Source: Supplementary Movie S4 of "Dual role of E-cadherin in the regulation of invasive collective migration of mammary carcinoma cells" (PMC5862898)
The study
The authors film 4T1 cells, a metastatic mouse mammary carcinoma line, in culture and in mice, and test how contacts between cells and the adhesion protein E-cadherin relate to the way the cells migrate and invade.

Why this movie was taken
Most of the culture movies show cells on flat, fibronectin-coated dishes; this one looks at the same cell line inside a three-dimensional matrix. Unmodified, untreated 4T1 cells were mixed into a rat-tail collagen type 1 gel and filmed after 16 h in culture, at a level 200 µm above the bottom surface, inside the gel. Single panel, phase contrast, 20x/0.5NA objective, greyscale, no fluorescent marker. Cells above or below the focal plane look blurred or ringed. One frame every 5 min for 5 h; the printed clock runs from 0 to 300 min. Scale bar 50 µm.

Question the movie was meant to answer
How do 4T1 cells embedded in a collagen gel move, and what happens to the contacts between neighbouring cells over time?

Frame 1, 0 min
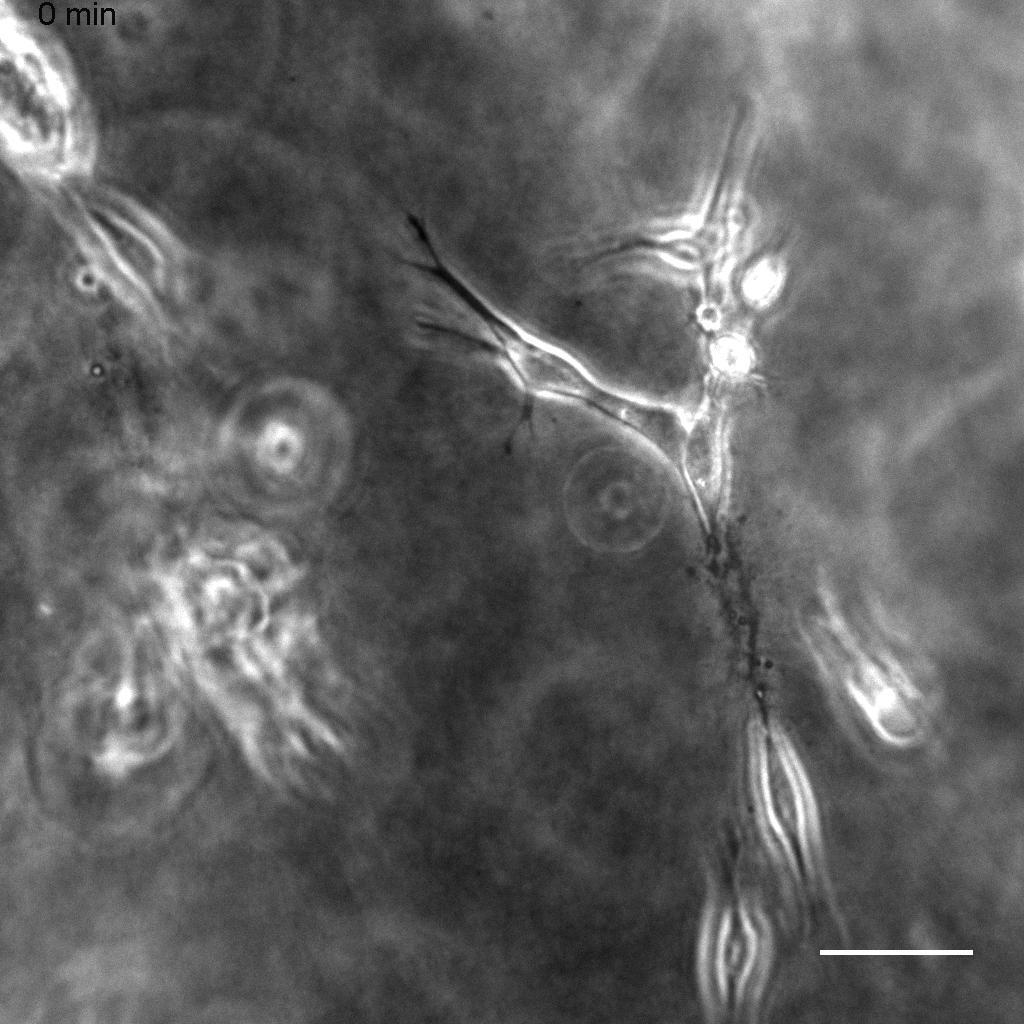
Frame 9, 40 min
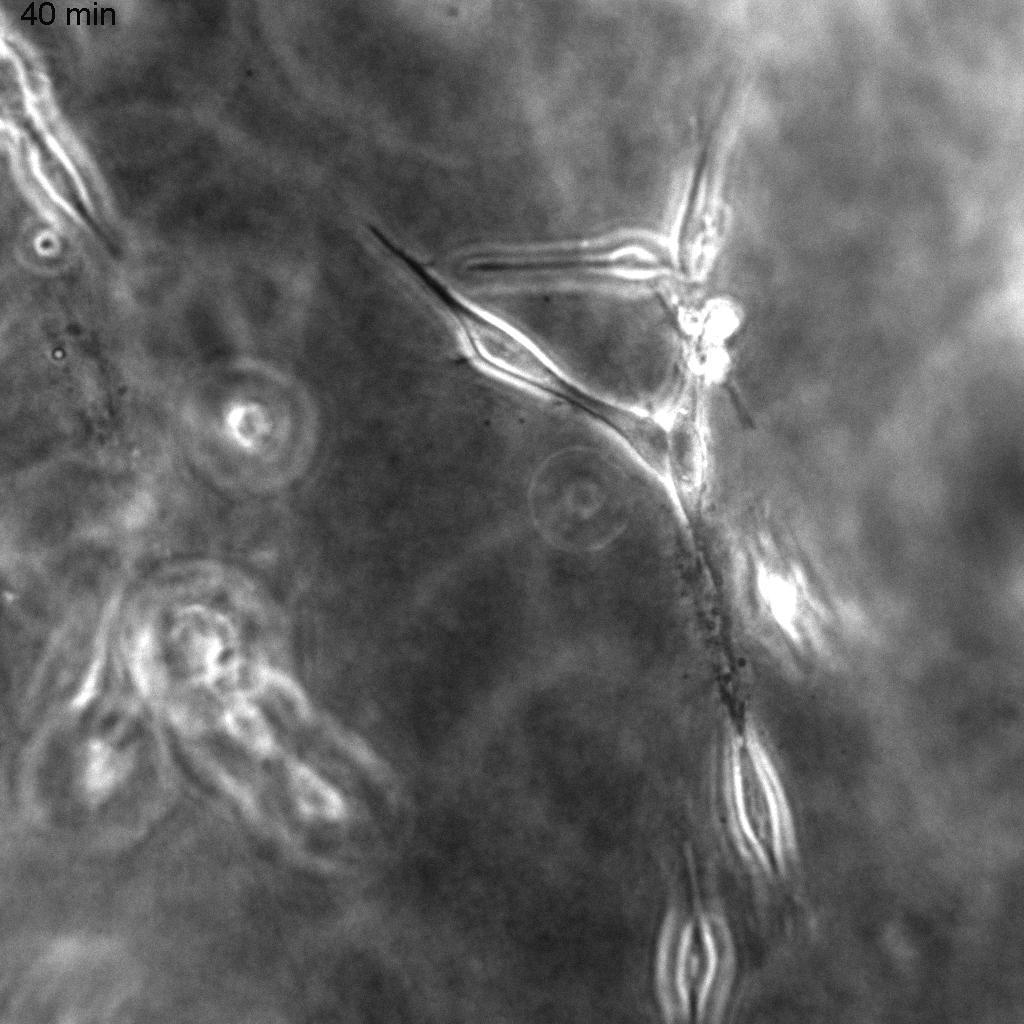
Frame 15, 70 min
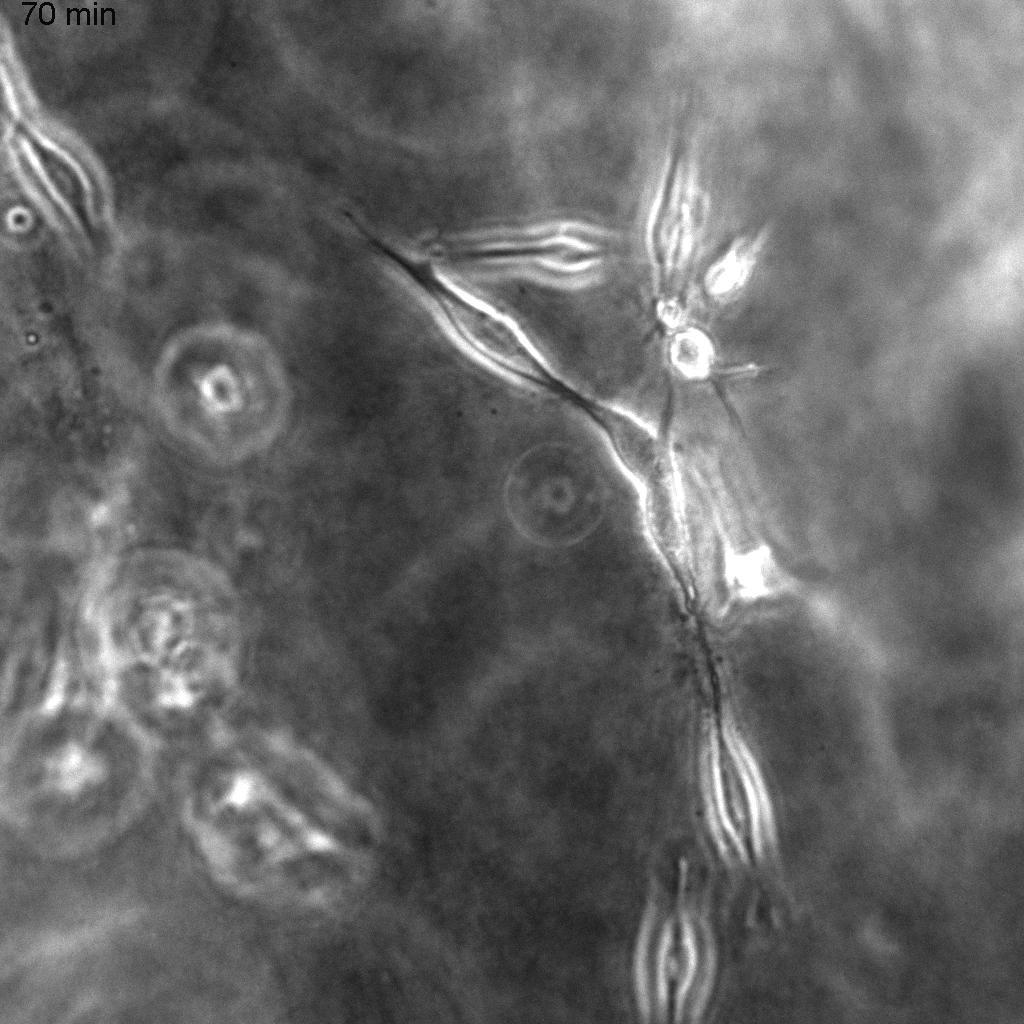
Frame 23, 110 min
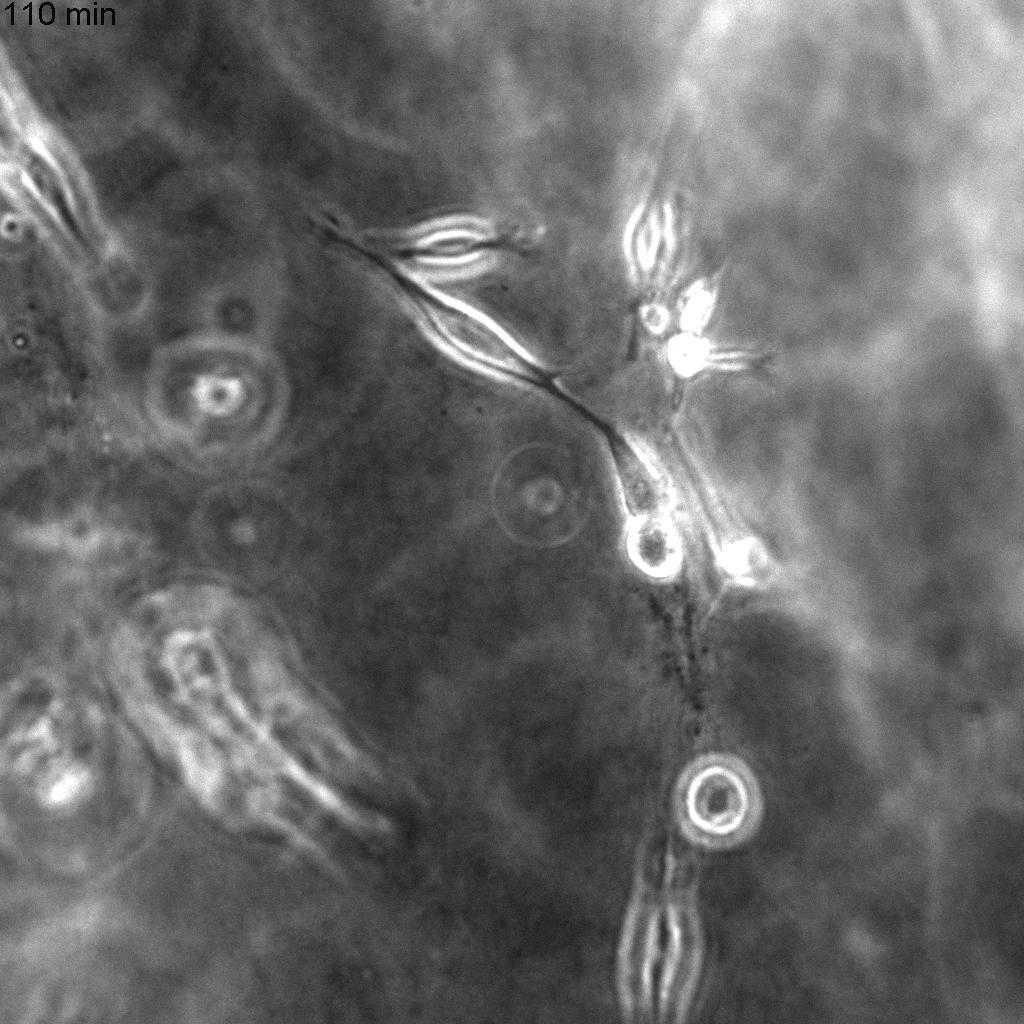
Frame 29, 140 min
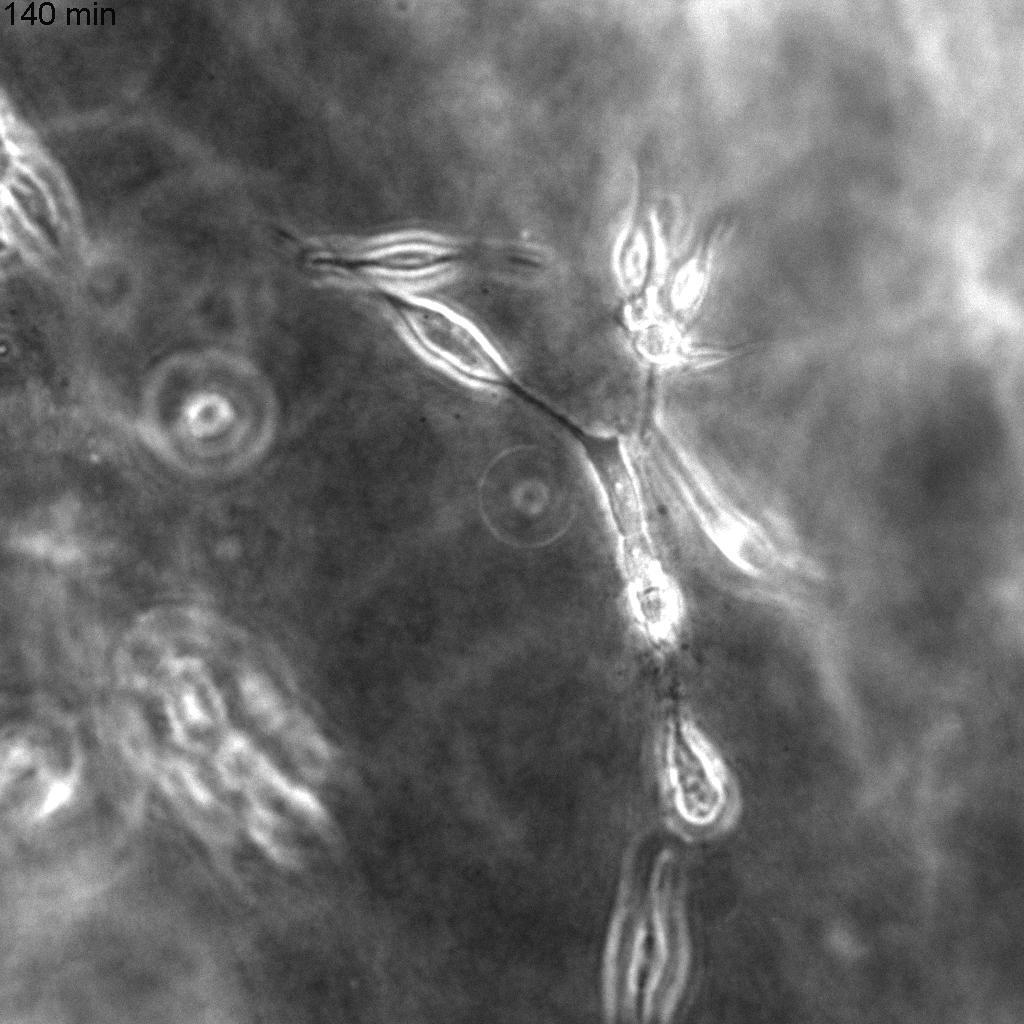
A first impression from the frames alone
The granular strand outlasts its occupants and is re-entered repeatedly, like a material memory of the path. Seen: dark granules mark a roughly 70 µm strand at 0 min. They remain when both end cells round up (95-110 min) and are covered when cells re-enter (140-155 min). Granules are exposed on the same line after the 245 min detachment, and a process and then a cell body follow that line from 255 to 300 min. Known: migrating cells can leave retraction fibres carrying migrasome-like vesicles, and invasive cells can leave proteolysed tunnels. Inference: deposited membrane, compacted matrix, or both may guide later cells, including newborn daughters, so files could be held together by their track as well as by cell contacts. The background does not mention such a track. Phase contrast cannot identify the granules.

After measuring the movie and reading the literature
Cells in gel re-enter a granular trail
In one film of cancer cells in a collagen gel, a trail of dark granules stays in place for about 40 minutes while the cells at its ends round up, and cells then spread back along it, but the granules are not shown to last longer or to guide the cells.

The tests that would show guidance cannot be run: there is no membrane or collagen label, and one strand with three episodes of occupation is too few for an entry rate. The one persistence test that could be run went against the headline claim. Granules exposed after 245 min do not match those at 100-130 min: 15 of 16 comparisons are at or below control, while the same windows recover a known match at 0.66-0.75.

What remains is narrower. Two 4T1 cells in a collagen gel are joined at the start by a line of dark granules about 72 µm long. The field slides about 64 µm, so I stabilised on a gel bead. The granules are then fixed objects, with level bands in the kymograph and almost none in the clean flank. Between about 95 and 135 min the end cells round up, both together at 105-115 min. The granules stay, with a clear gap to the lower cell, and correlate at 0.65-0.77 over 10-30 min. Cells then enter from both ends. The lower cell becomes two bodies, probably by division; one takes the strand and the other leaves.

Two more episodes use the line: the upper cell at 50-90 min, which the first reader missed, and a process followed by a cell body at 255-300 min. The later line lies within about 2.5 µm of the earlier one, inside a 4 µm landmark uncertainty. The strand is not empty at the start, since cords run through it.

The likeliest reading is ordinary: residue from living processes and rounding cells, along which the same cells or daughters respread, as known on flat substrates. A tunnel or aligned collagen is the chief rival; a line that stays while its granules change would suit it. Chance cannot be excluded. Of two granular strands in the field, only one is re-entered. None of the four flat-culture movies opened gave a clear repeat, on sampled frames.

The source paper calls these structures stable tethers that stay intact and describes departure-return cycles in 2D. Figs 1, 2 and 5 show tethers, not this residue. The nearest known result is vesicle-rich trails followed by breast cancer cells; membrane tracks and self-attracting footprints are also published. What is left as new is one unlabelled example in a gel of a strand that stays through the rounding of its end cells. It is suggestive, of a known kind, and of low to moderate interest.

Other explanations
1. Physical path in the gel (tunnel or aligned collagen, granules as debris), about 25%. FOR: same line within about 2.5 µm after more than 2 h, even though the granule pattern changed; lateral SD of about 4.5-5 µm is wider than one thread. AGAINST: no collagen image and no visible tunnel wall. May coexist with the best explanation.

2. One continuous living tether throughout, about 7%. FOR: cords at 0-80 min; paper text. AGAINST: at 105-130 min only separate fixed granules and a gap are seen, and the cells separate at 245 min. Threads of 20-200 nm would not be seen.

3. Chance or geometry alone (neighbours facing each other across a short line), about 6%. FOR: one strand, three episodes, related cells, and the second strand not entered. AGAINST: close overlap of the lines, within limited precision.

4. Drift, focus or phase artefact, about 2%. Granules are fixed after stabilisation and the clean flank gives nearly none.

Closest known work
Nearest: PMC9091308 (opened). MCF10CA breast cancer cells leave hyaluronan-coated, vesicle-rich trails that followers use, with suggestive 3D/CAM images. Same: carcinoma residue, then following. Differs: labels, cell tracking, hyaluronidase test. Left as new here: one unlabelled example in a collagen gel in which a strand stays while its end cells round up.

PMC10431708 (opened): fibroblast membrane tracks, also in 3D collagen, are a spatial memory read and erased by cancer cells. Differs: depositor is a fibroblast.

PMC8257581 (opened): MDCK footprints draw cells back over visited ground; micropatterned 1D/2D.

PMC7614879 (opened): retraction fibres guide daughter respreading; MCF10A, mostly flat culture.

PMC4872764, PMC7887597 (not opened; search text only): division in collagen gels.

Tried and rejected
- Same granules across 100-130 v 250-265 min: matched-window test, 15 of 16 at or below control, 1 of 16 marginal, positive comparison found in the same windows. Persistence through both exposures rejected as a claim.
- Drift as the cause: rejected after bead stabilisation.
- Second strand (upper left, frames 1-24): residue seen, no re-entry; goes against generality.
- 2D movies S2, S3, S5, S8: tethers and trailing fibres, no emptied-and-refilled granular strip recognised. Coarse sampling and no positive control, so this is weak.
- Not run: entry rate against neighbouring gel (one strand, three episodes: too few); molecular identity of granules, collagen structure (no label).

